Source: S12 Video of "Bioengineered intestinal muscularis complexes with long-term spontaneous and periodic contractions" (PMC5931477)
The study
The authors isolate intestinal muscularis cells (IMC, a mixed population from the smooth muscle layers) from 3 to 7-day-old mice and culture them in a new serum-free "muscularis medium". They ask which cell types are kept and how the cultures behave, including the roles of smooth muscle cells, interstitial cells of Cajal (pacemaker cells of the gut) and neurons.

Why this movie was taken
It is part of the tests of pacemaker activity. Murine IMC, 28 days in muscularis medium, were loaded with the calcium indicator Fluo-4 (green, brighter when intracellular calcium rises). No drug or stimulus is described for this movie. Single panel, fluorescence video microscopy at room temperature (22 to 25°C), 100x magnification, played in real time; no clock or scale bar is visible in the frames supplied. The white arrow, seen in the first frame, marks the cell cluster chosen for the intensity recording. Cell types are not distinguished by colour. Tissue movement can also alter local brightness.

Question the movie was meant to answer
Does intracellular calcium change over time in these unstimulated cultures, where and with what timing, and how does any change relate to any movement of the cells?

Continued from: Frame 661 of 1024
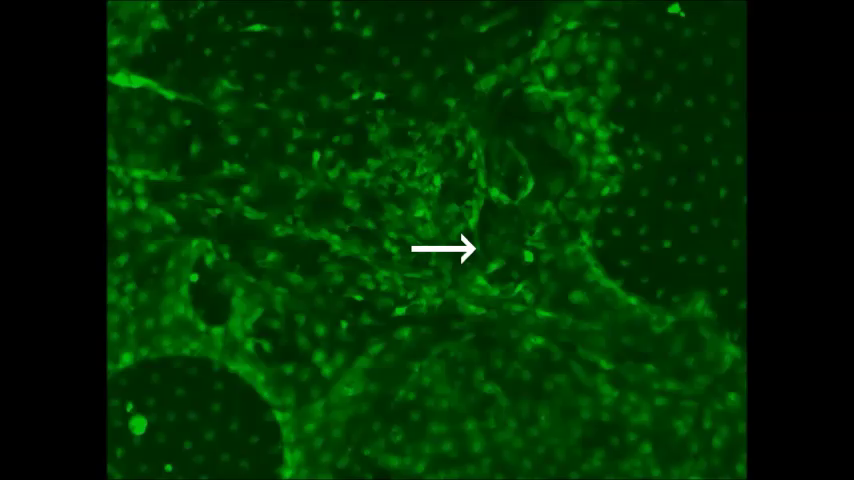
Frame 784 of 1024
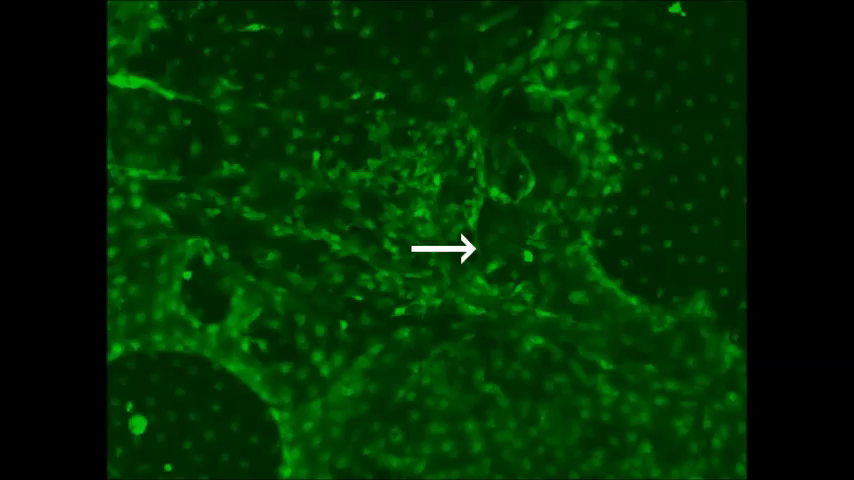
The centre keeps its own rhythm through three more calcium-contraction cycles, while the strand ends its ninth pull and goes through nearly all of a tenth. In the arrowed patch Fluo-4 rises halfway by about frames 692, 734 and 776, and the loop is narrowest near 703, 747 and 785. The first two rises are about 15%; the last is only about 6% and the loop moves less with it, repeating the link between the size of the calcium rise and the size of the contraction.

The strand's outer rim and round body are still in at frame 681 and have recoiled by 702. They are moving back in by 723, stay in through 763 and have largely returned by 784, while the nearby flat sheet's nuclei stay fixed. The tenth onset follows the ninth by about 90 frames.

The first and third central contractions coincide with strand release, but the second falls while the strand holds. The centre thus contracts more than once per strand cycle, and its phase shifts, which favours separate excitation over tension passing between them.

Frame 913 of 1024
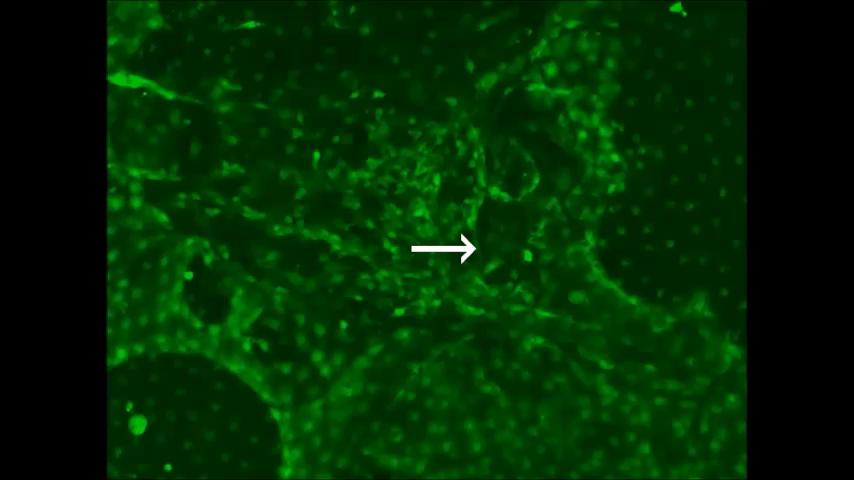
The centre makes three calcium-contraction cycles of uneven strength, while the strand completes an eleventh contraction and begins a twelfth. In the arrowed patch Fluo-4 rises halfway by about frames 812, 852 and 894. The first and third rises are only about 5 to 7%, the middle one about 18%. The loop narrows near frames 821, 865 and 901, and moves furthest after the large transient. The timing stays near 40 frames although the strength does not, as if the pacing continues while the number of responding cells, or the calcium rise in each, varies.

The strand's outer rim and round body are relaxed at frame 805, drawn inward by 827 and creep only slightly further through 870. They have recoiled by 891 and are partway back in by 913, while the nearby flat sheet's nuclei stay fixed. Quick shortening, a sustained hold and complete recoil suggest that the muscle still recovers well. Its last onsets are about 90 to 100 frames apart, more than twice the centre's interval, so the two rhythms stay separate.

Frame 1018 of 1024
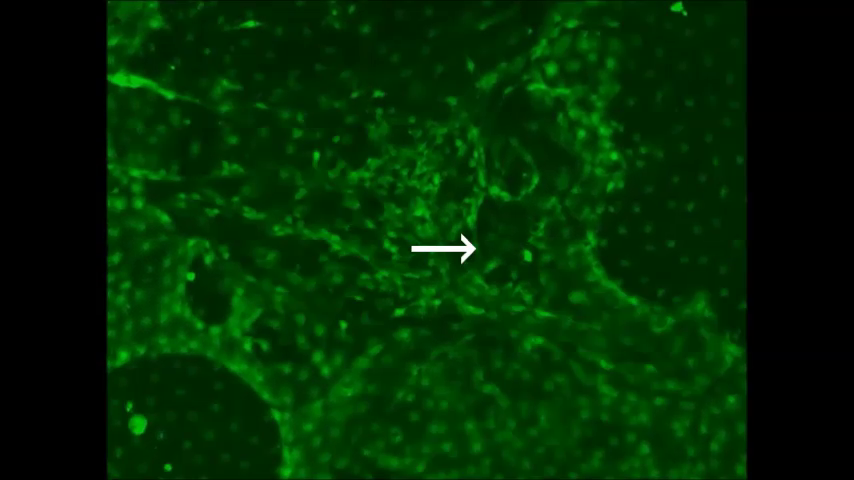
Both regions stay active toward the end of the recording. In the arrowed patch Fluo-4 rises halfway by about frames 934 and 975, each time by about 12%, and the loop is narrowest near 945 and 987. By 1001 the patch is dim and the loop open, and both stay so through 1018. This makes 25 calcium transients, on average 40 frames apart and mostly 35 to 44, each with its half-rise before that of the central contraction. The regular timing suits a local pacemaker, which could be ICC or smooth muscle excitable on its own.

The strand completes its twelfth contraction and begins a thirteenth. Its outer rim and round body continue inward until frame 948, have partly let go at 965 and have recoiled by 983. They are moving in again by 1001 and further by 1018, while the nearby flat sheet's nuclei stay fixed. Its onsets range from about 55 to 110 frames apart, averaging about 80, with no sign of fatigue. Strand pulls start at all points of the central cycle, which favours separately excited groups.

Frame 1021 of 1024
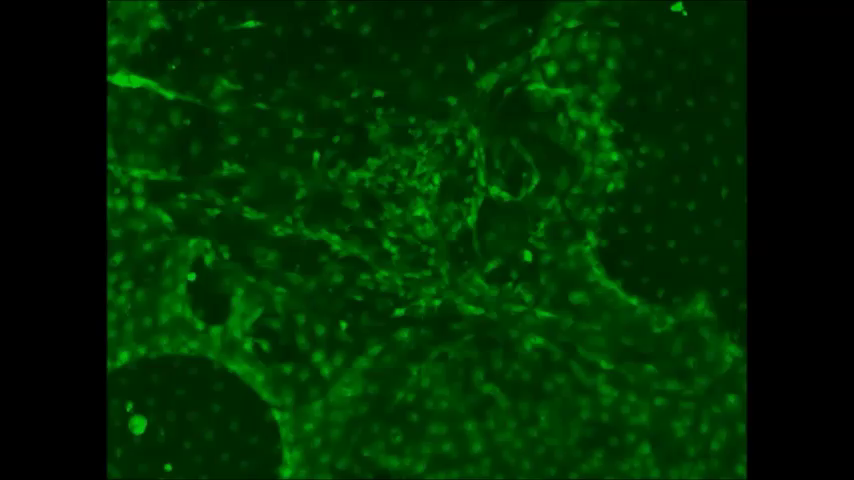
A new calcium transient probably begins in the marked patch. Fluo-4 there rises by about 7% by frame 1021 while the rest of the field dims slightly, and it does so roughly 45 frames after the last rise, when the next was due. The loop has hardly begun to move, as expected if calcium again comes first. The arrow disappears and the video refreshes at the same moment, so this single step alone is less secure than the earlier transients. The strand is still creeping inward in its thirteenth contraction.

With the arrow removed, a thin elongated cell or process can be seen more fully along the edge of the patch, continuous with the bright strand descending from the loop. It could be smooth muscle, ICC or a neuronal fibre, but shape alone cannot identify it. Its appearance is not a calcium rise, because much of it was simply covered.

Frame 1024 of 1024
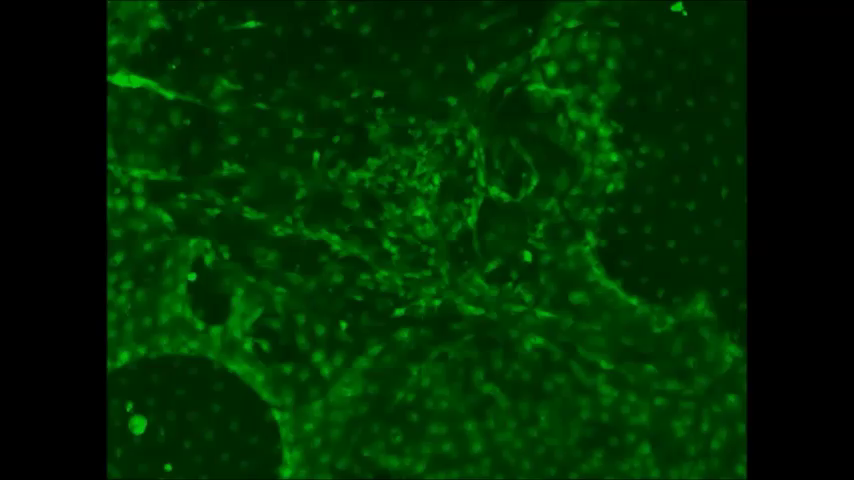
The centre begins another contraction as the recording ends. Fluo-4 in the marked patch stays raised, and the loop and the border with the large flat sheet have started inward by the last frames, only a few frames after the calcium rise. This supports reading that rise as a real twenty-sixth transient. The strand continues to creep inward in its thirteenth pull, so the duration and release of both contractions are unknown.

Across the whole movie, this unstimulated culture contracts at two sites with different timing: the centre about every 40 frames after a calcium transient in the marked patch, and the strand about every 80 frames, less regularly, without a calcium signal that can be separated from its movement. The tissue has evidently kept working contractile muscle and an internal source of excitation. That source could be ICC or the muscle itself, since Fluo-4 does not tell the cells apart.

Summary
After 28 days, these muscularis cells form a network of strands and clusters beside flat sheets, and it works without a stimulus at two main sites. In the patch at the arrow tip, Fluo-4 rises 25 times, by about 5–20%, on average every 40 frames (35–50). Each rise is followed by narrowing of the central loop, which reopens as calcium falls. A twenty-sixth rise probably starts at frame 1021. The strand around the oval gap pulls in, holds and releases separately: twelve cycles finish by frame 983 and a thirteenth is under way at the end. Its onsets are about 55–110 frames apart, averaging about 80. Nuclei in the sheet by the strand stay fixed, so this is local force rather than drift. Assuming 30 frames per second, the centre beats about 45 times and the strand about 22 times a minute. In intact gut, ICC depolarise coupled smooth muscle and calcium entry drives contraction [PMC7093646]; the same chain could act here, but Fluo-4 does not identify the cells.

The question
Yes. Calcium changes spontaneously and rhythmically in the marked patch, and it leads central movement. The patch is halfway up about 4 frames before the loop is halfway in, in all 25 cycles. The patch transients remain after the tissue's movement is compensated, whereas the brightness swings beside the loop and at the border largely vanish, so those were movement. Compare the patch dim at frames 17, 286 and 361 with bright at 27, 63 and 541. At 30 frames per second the lead is roughly 0.12 s, similar to the 0.12 s from smooth muscle calcium and 0.18 s from ICC calcium to displacement measured in mouse colon [PMC7806270]. For the strand the question stays open: its brightness changes are small and peak with or slightly after the pull, as compaction would produce. Lead in time supports causation but does not prove it, and the patch's cell type is unknown.

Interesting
1. Weak calcium rises (about 5–7%, peaking near frames 577, 783, 819 and 905) go with weak central contractions, while their timing stays near 40 frames. Pacing may continue while fewer cells respond. Moderate confidence: size correlates with movement, but video compression blurs small differences. Test with raw recordings at single-cell resolution.

2. Strand pulls start at all points of the central cycle, so the two groups look separately excited. Moderate confidence, as thirteen pulls could hide weak coupling. Test with motion-corrected calcium maps, gap-junction blockers and cutting the bridge between them.

3. In another movie of this study, 300 µM niflumic acid, which blocks calcium-activated chloride channels, cuts culture movement about fivefold. In a third, movement continues in 10 µM tetrodotoxin but nearly stops in 400 µM. This fits chloride-channel pacing by ICC that does not need ordinary nerve firing, but neither drug is specific at high dose and neither was tested here. Test with KIT staining, selective ANO1 block and calcium imaging together.

4. Spots in the flat sheets, probably nuclei, brighten until about frames 330–530 and then fade, out of step with either rhythm. Other tissue shows a similar slow rise and fade, so dye, focus or bleaching is more likely than calcium signalling. Test with ratiometric dye.

